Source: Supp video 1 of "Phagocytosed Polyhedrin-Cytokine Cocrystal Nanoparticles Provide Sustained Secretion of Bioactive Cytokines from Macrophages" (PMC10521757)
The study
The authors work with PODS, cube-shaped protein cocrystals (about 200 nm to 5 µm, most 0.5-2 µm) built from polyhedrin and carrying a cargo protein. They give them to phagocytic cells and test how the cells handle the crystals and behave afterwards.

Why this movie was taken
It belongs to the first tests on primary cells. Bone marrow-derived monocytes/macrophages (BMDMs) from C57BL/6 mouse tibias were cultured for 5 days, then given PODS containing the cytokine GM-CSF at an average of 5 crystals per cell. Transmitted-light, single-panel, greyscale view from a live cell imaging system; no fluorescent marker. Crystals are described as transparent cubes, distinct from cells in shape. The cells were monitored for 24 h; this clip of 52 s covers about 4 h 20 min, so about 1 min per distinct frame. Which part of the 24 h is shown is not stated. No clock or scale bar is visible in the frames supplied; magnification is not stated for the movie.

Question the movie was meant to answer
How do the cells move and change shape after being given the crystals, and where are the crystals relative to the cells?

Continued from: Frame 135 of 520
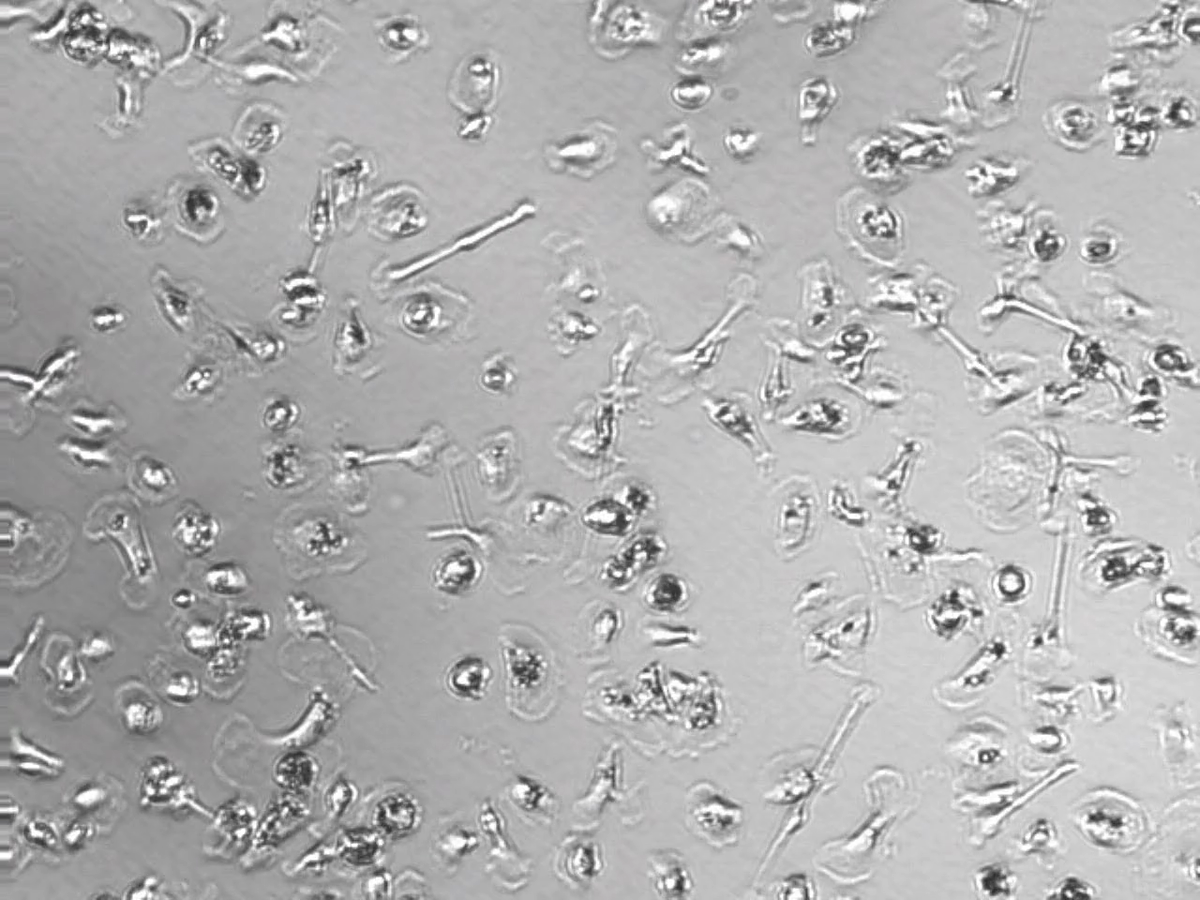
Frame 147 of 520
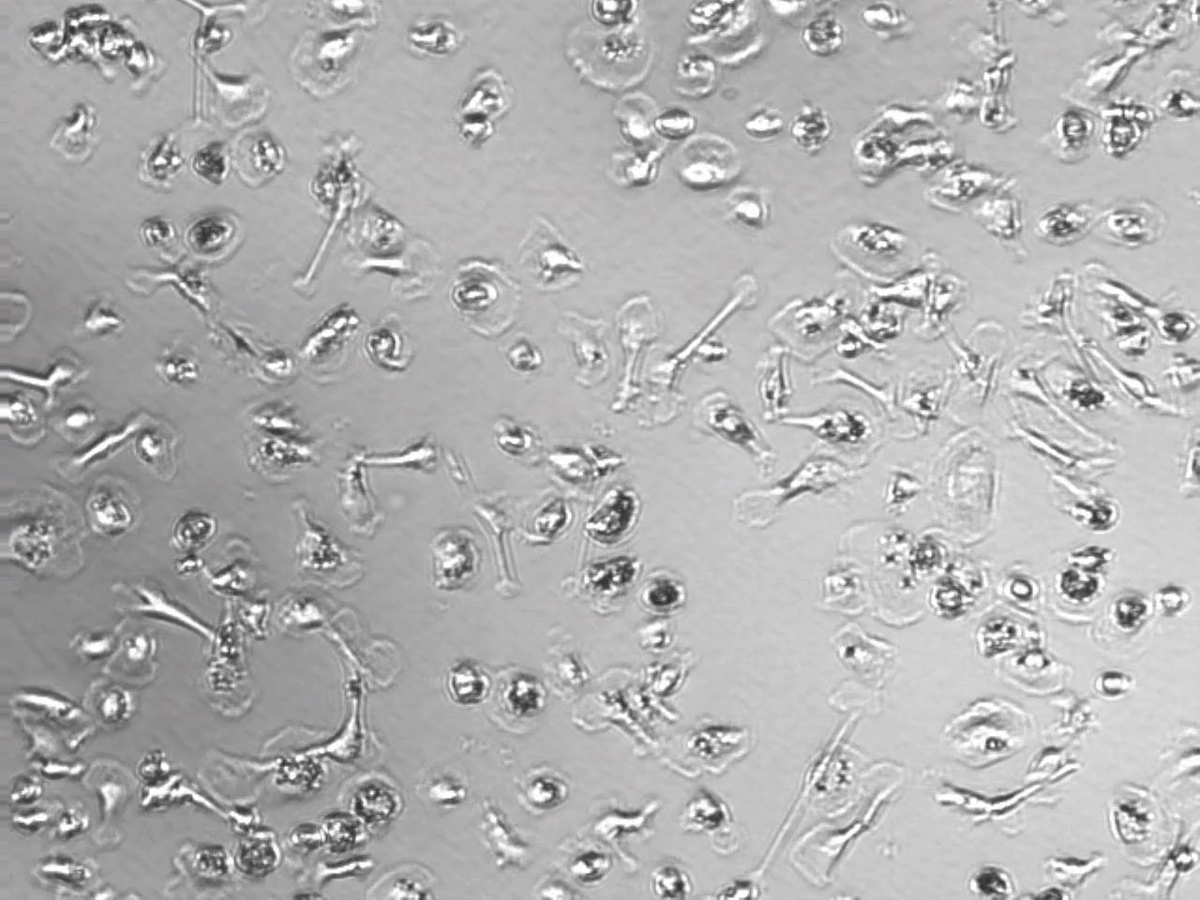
Tension is again released abruptly, while other cells build new spindles over these 6 minutes. The rod-shaped cell at upper left shortens to a compact body within about two minutes. On the right, the upright process with the fan-shaped foot stays taut for about 4 minutes after a crossing cell parts from its upper end, then collapses within a minute or so into the granular cell below. The tether's remnant behaves differently, shortening gradually to a stump on its upper cell, so recoil is not always sudden. Nearby, a thick forked arm is remodelled into a long spindle that runs past a granular macrophage, which spreads its own lamella. The broad pale cell narrows to a ridged oval without rounding up.

The lower cluster's shared skirt breaks up as a granular cell pulls away, favouring overlapping lamellae over fusion.

One macrophage on the right shows separate dark grains scattered across a thin lamella, away from its main load. So grains are not always bunched over the body; they could be individual PODS, inside or on top, or vesicles.

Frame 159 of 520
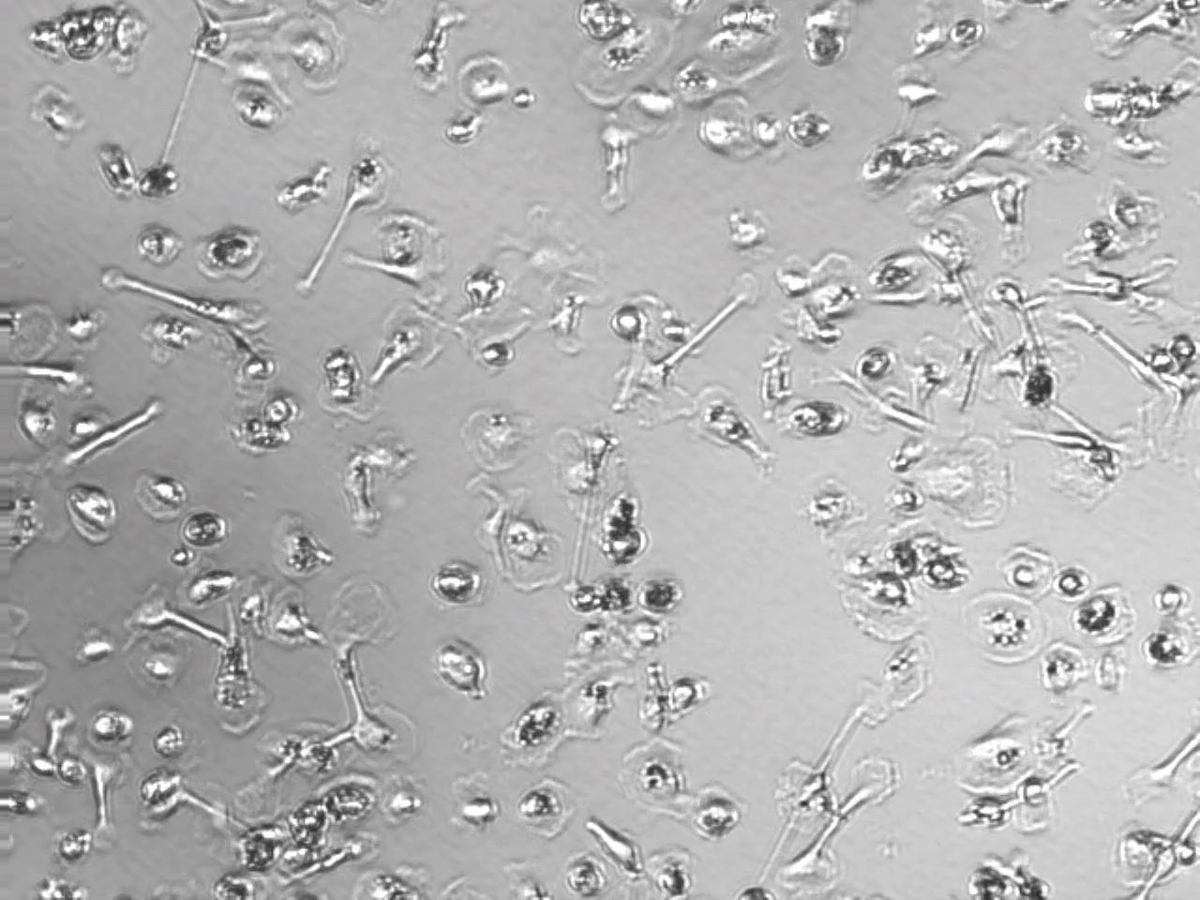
The cells are again putting processes under tension, and one strand is now clearly tied to a moving cell. Near the upper left, a dark granular cell crawls away over about 6 minutes while the thin strand from the cell above lengthens and swings with it, so the two are probably adherent. Whether the strand is membrane drawn from either cell or a true bridge cannot be told, and no transfer is visible. In the lower-left group, a curved cell arm straightens into a taut strut between two anchored ends, as expected if contraction has removed its slack.

On the right, the broad pale cell re-spreads from a ridged oval into a wide, ruffled lamella within about 4 minutes, so that contraction was also reversible. Nearby, a granular cell flattens into a disc, and several discrete dark grains stay over its body inside a clear lamella. This is the best case yet for individual PODS, though vesicles and surface-bound crystals remain possible.

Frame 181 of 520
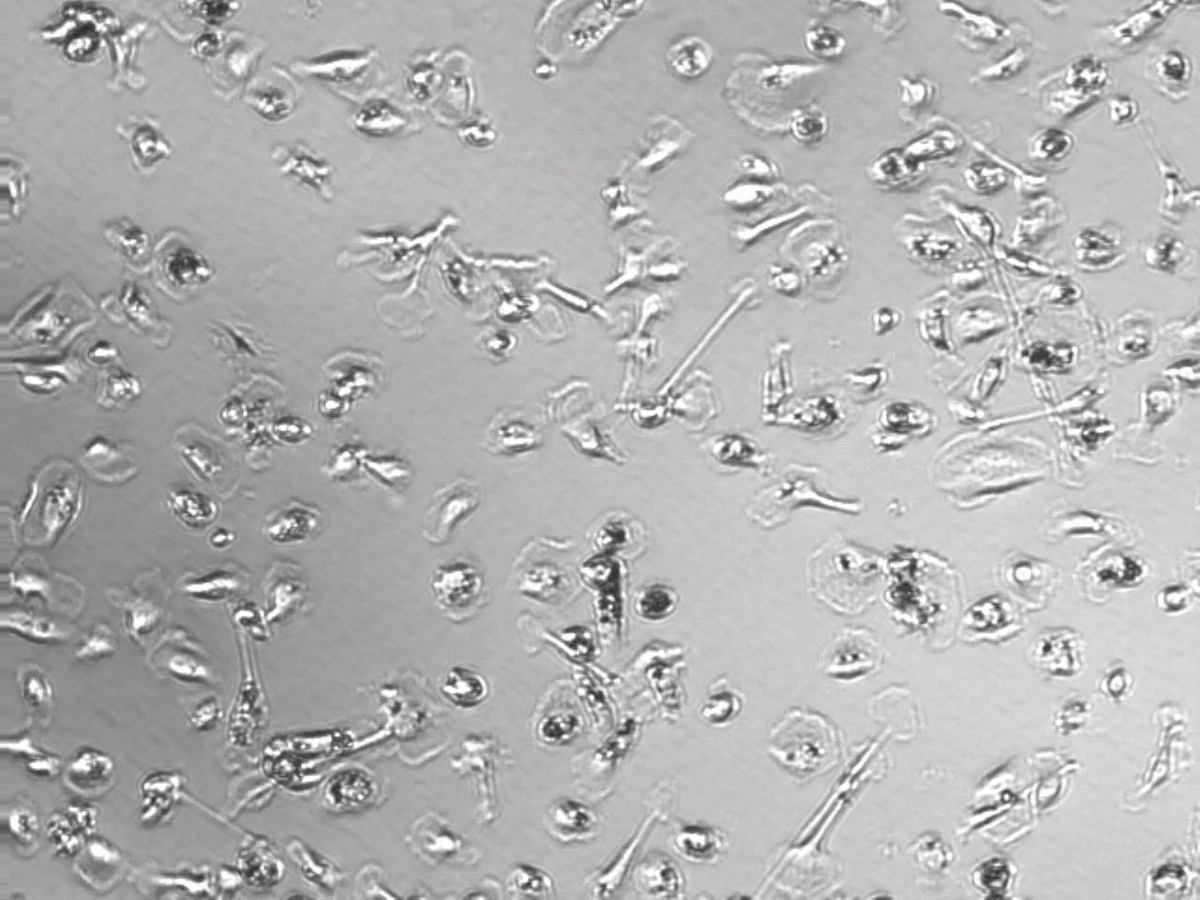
The cells release one stretched adhesion after another over about 11 minutes while new lamellae spread elsewhere. At the upper left, the strand disappears within two minutes and its granular cell appears back beside the upper cell, probably pulled in, which supports a load-bearing attachment. Two long spindles below it then collapse a few minutes apart, and in the lower-left group a fan-tipped arm retracts before its neighbouring strut shortens. One straight process near the centre holds throughout, so adhesion lifetimes differ widely.

The broad pale cell narrows to a ridged leaf in about 3 minutes, re-spreads into a disc within another 2, then elongates with one thickened edge, perhaps a contractile margin.

On the right, a compact, very dark macrophage spreads a wide, thin veil late in the interval with its grains still central. A heavy granular load therefore does not prevent spreading. The central dark cells pack into a column, but fusion or cargo exchange is not evident, and the grains remain unproven as PODS.

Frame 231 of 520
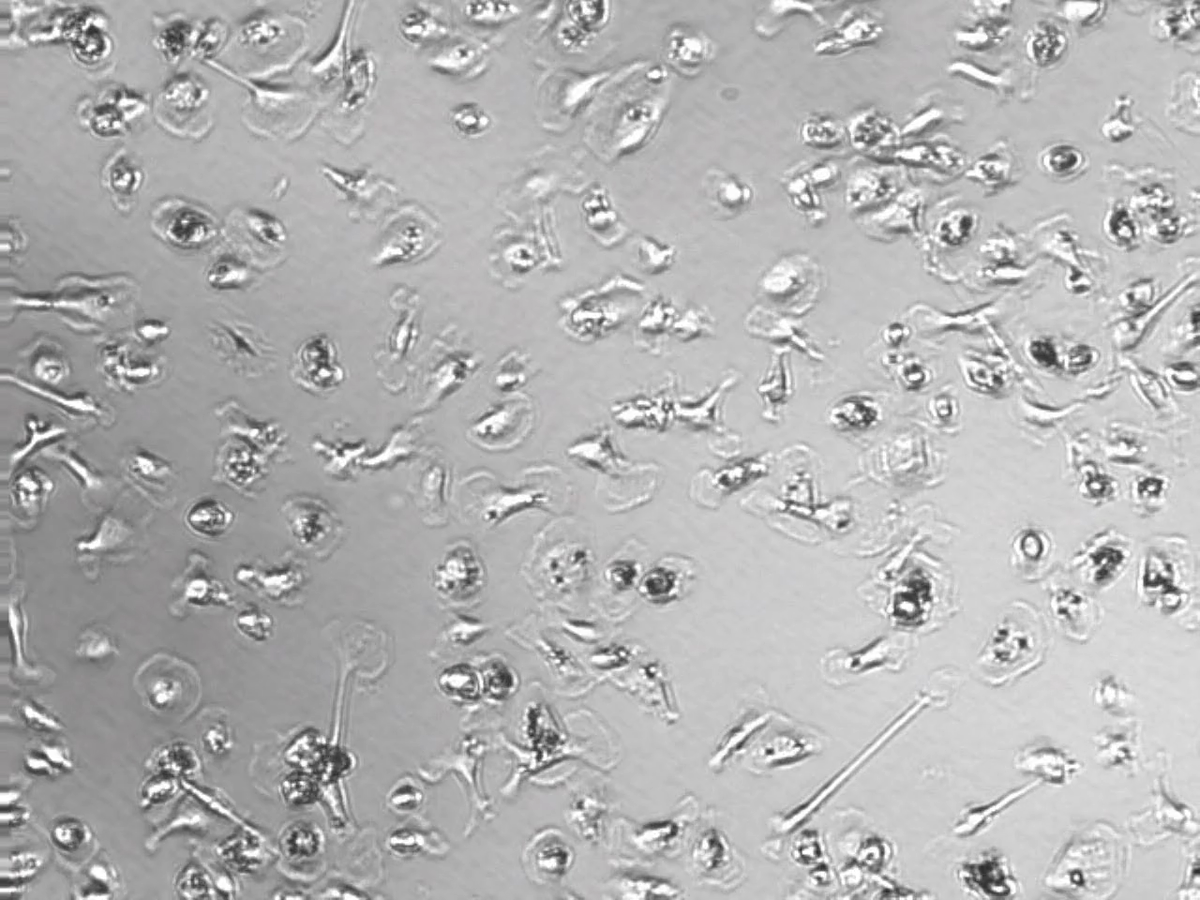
Anchorage now seems to decide which processes survive these roughly 25 minutes. The long spindle near the bottom right keeps a spread lamella at its tip and stays straight throughout, while the central process that outlasted its neighbours shortens into a compact, ridged body within about 8 minutes, probably by adhesion failure and myosin pull. In the lower-left group, a pale cell crowded by dark granular ones holds a fan at either end. As a granular cell that had climbed over it steps back down, a straight, taut stalk to the upper fan comes into view; the granular cells only lie against it, and their own grains go with them.

The broad pale cell on the right narrows, rounds into a disc, folds into ridges and spreads again, so its cycling has not slowed. The central dark column disperses into separate cells, confirming reversible packing rather than fusion. A small spiky remnant at left stays fixed, so the surrounding displacements are genuine migration. Dark grains travel with cells and leave no obvious trail, consistent with retained PODS, but whether they are inside remains unproven.

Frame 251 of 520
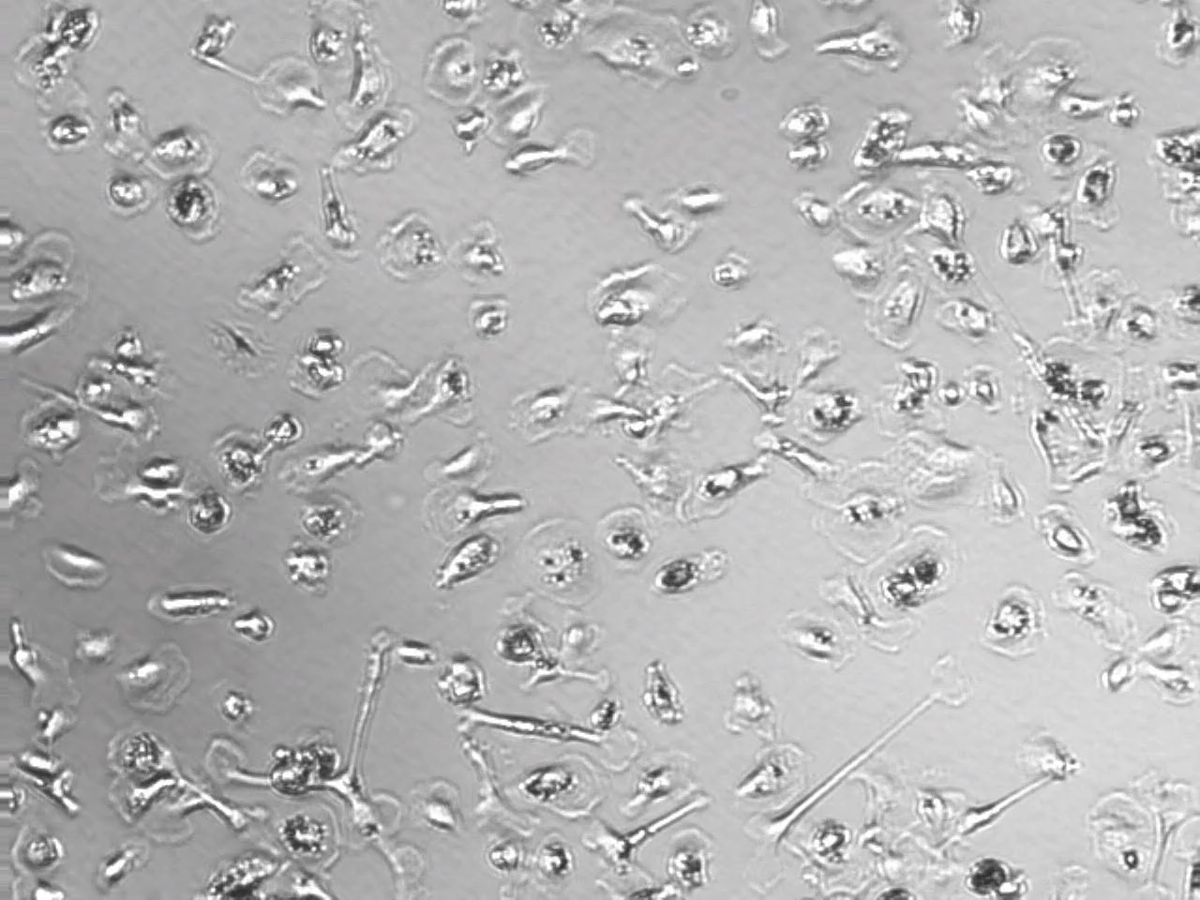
The cells keep turning over adhesions for these 10 minutes, but fixed anchors now coexist with very mobile bodies. In the lower-left group, the upper fan of the pale cell collapses to a narrow foot within about 3 minutes, yet its stalk stays taut and thickens as cytoplasm probably flows into it. The neighbouring dark cells move aside and leave the stalk in place, showing it continuing past them into the paler body below, so they are bystanders rather than its owners.

On the right, a diagonal process lengthens past a dark granular pair within about 5 minutes, then its far part withdraws and its thick part gathers beside the pair, trailing a thin strand. This looks like contents shifting along one process, with no transfer evident. The broad pale cell narrows and re-spreads again.

One central macrophage stays flat and in place, with discrete dark grains over its body. A new rod-like spindle also carries grains along its length, so such material can enter or coat narrow processes. Neither case proves internal PODS.

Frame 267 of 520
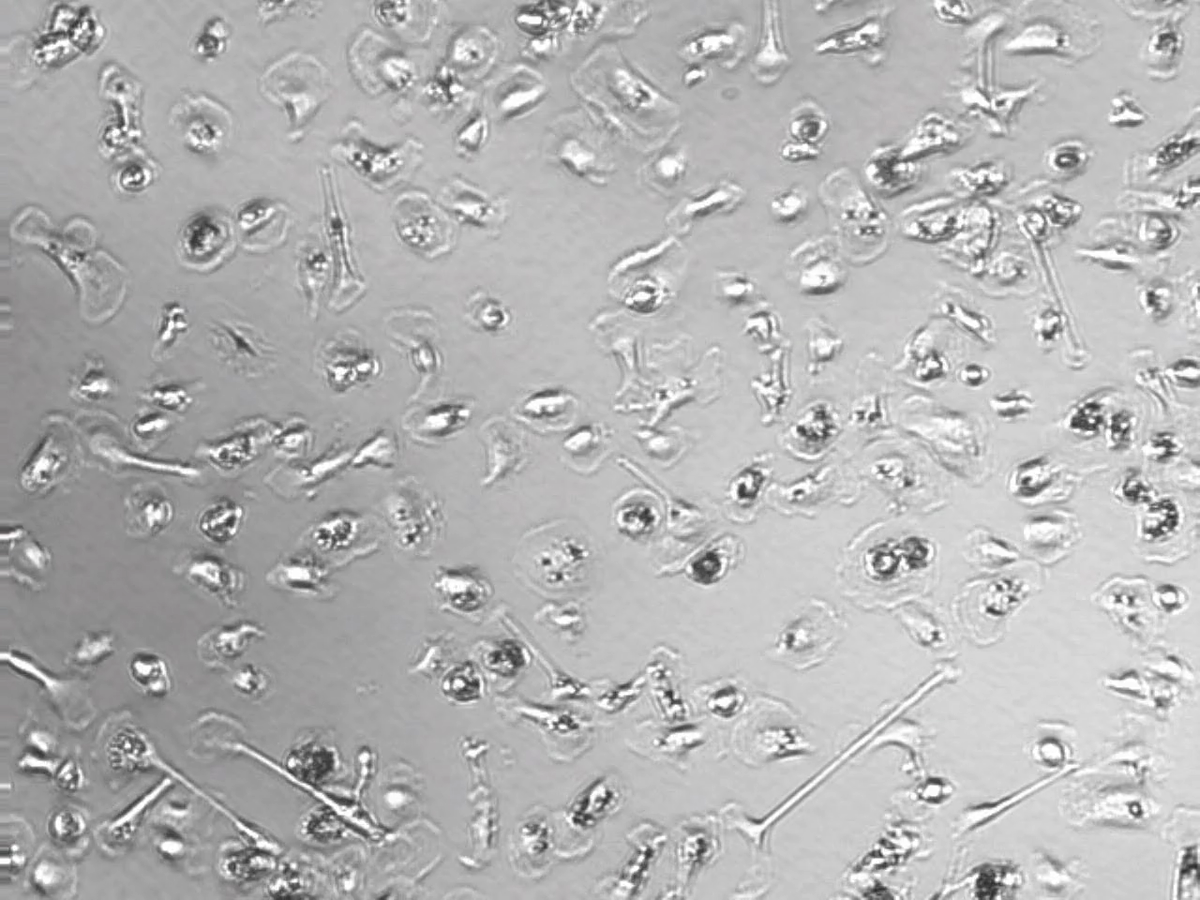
The cells settle which of their adhesions carry tension over these 8 minutes. On the right, the diagonal process I described thickens along its length for the first few minutes, then lets go beside the dark granular pair and recoils to a compact body near the upper cells within about 3 minutes, probably by myosin pull. The pair stays behind with its grains, so it was neither the anchor nor an obvious recipient of cargo. Nearby, a granular cell at the end of a taut strand steps aside, showing that the strand has its own foot.

In the lower-left group, the upright stalk holds at first, then shortens to a stub over about 4 minutes, while the opposite arm straightens into a long strut ending in a lamella. One paler body probably bears both arms, with one adhesion outlasting the other. The dark cells only lie alongside.

The long lower-right spindle thickens yet stays anchored. A flat central macrophage holds its discrete dark grains in place, still unproven as internal PODS.

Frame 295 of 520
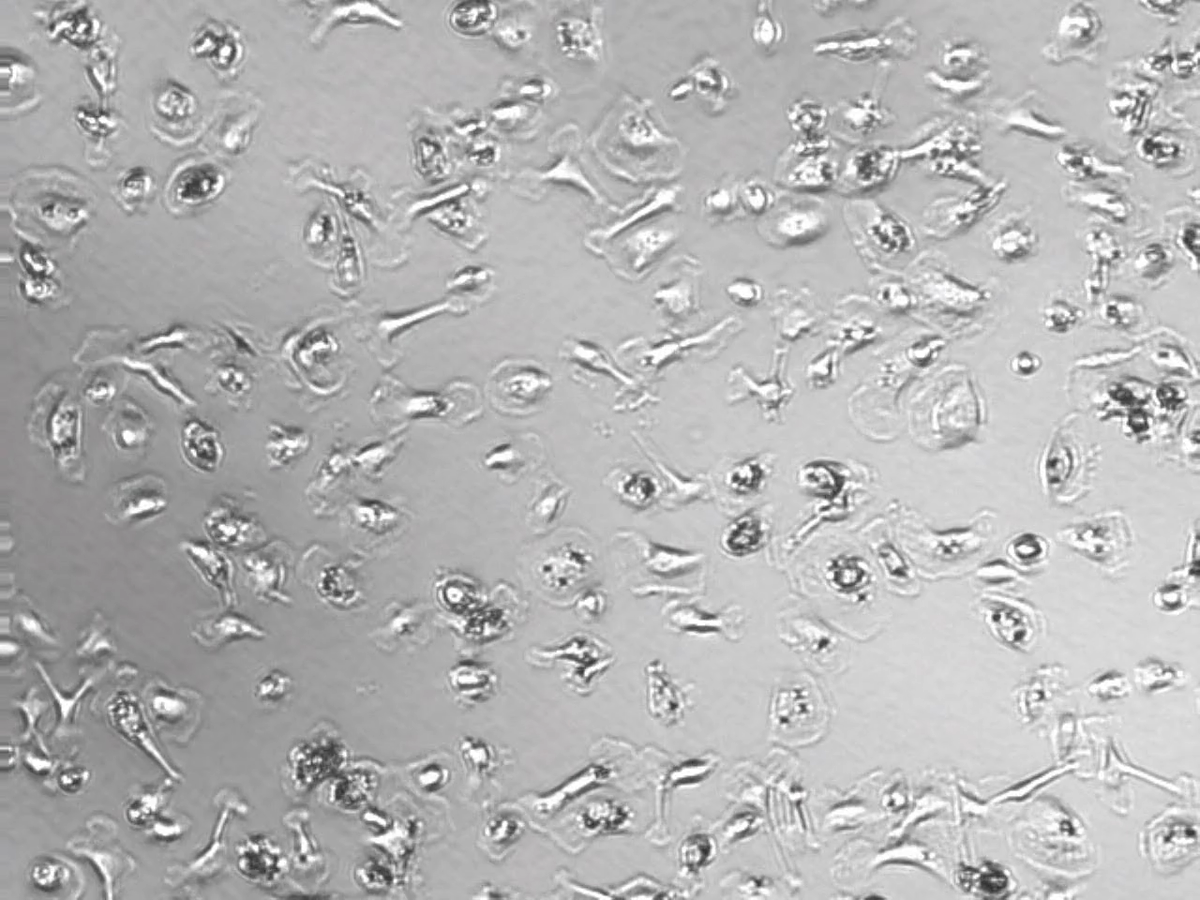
The cells shed three long-held attachments over these 14 minutes, one after another. The lower-right spindle, anchored since well before this interval, holds for about 4 minutes, then collapses within the next 2 to 3. The lower-left strut loses the lamella at its tip but stays straight until about 9 minutes in, then recoils into the dark cluster within about a minute and a half. The strand on the right stays taut until the last half-minute, when its foot releases and it gathers at once into a short body at its upper end. Lasting anchorage therefore only delays recoil, probably until myosin pull exceeds adhesion strength; a strut held for many minutes can be lost in one. Another lower-right strut stays taut throughout.

The broad pale cell narrows with a thickened edge, then re-spreads into a ruffled disc within about 3 minutes, overlapping a neighbour's lamella.

The heavily granular pair separates, while other dark cells on the right gather into a tighter group, so these associations remain reversible. The flat central macrophage barely moves, and its discrete grains stay over its body. That favours retained cargo, but internal PODS remain unproven.

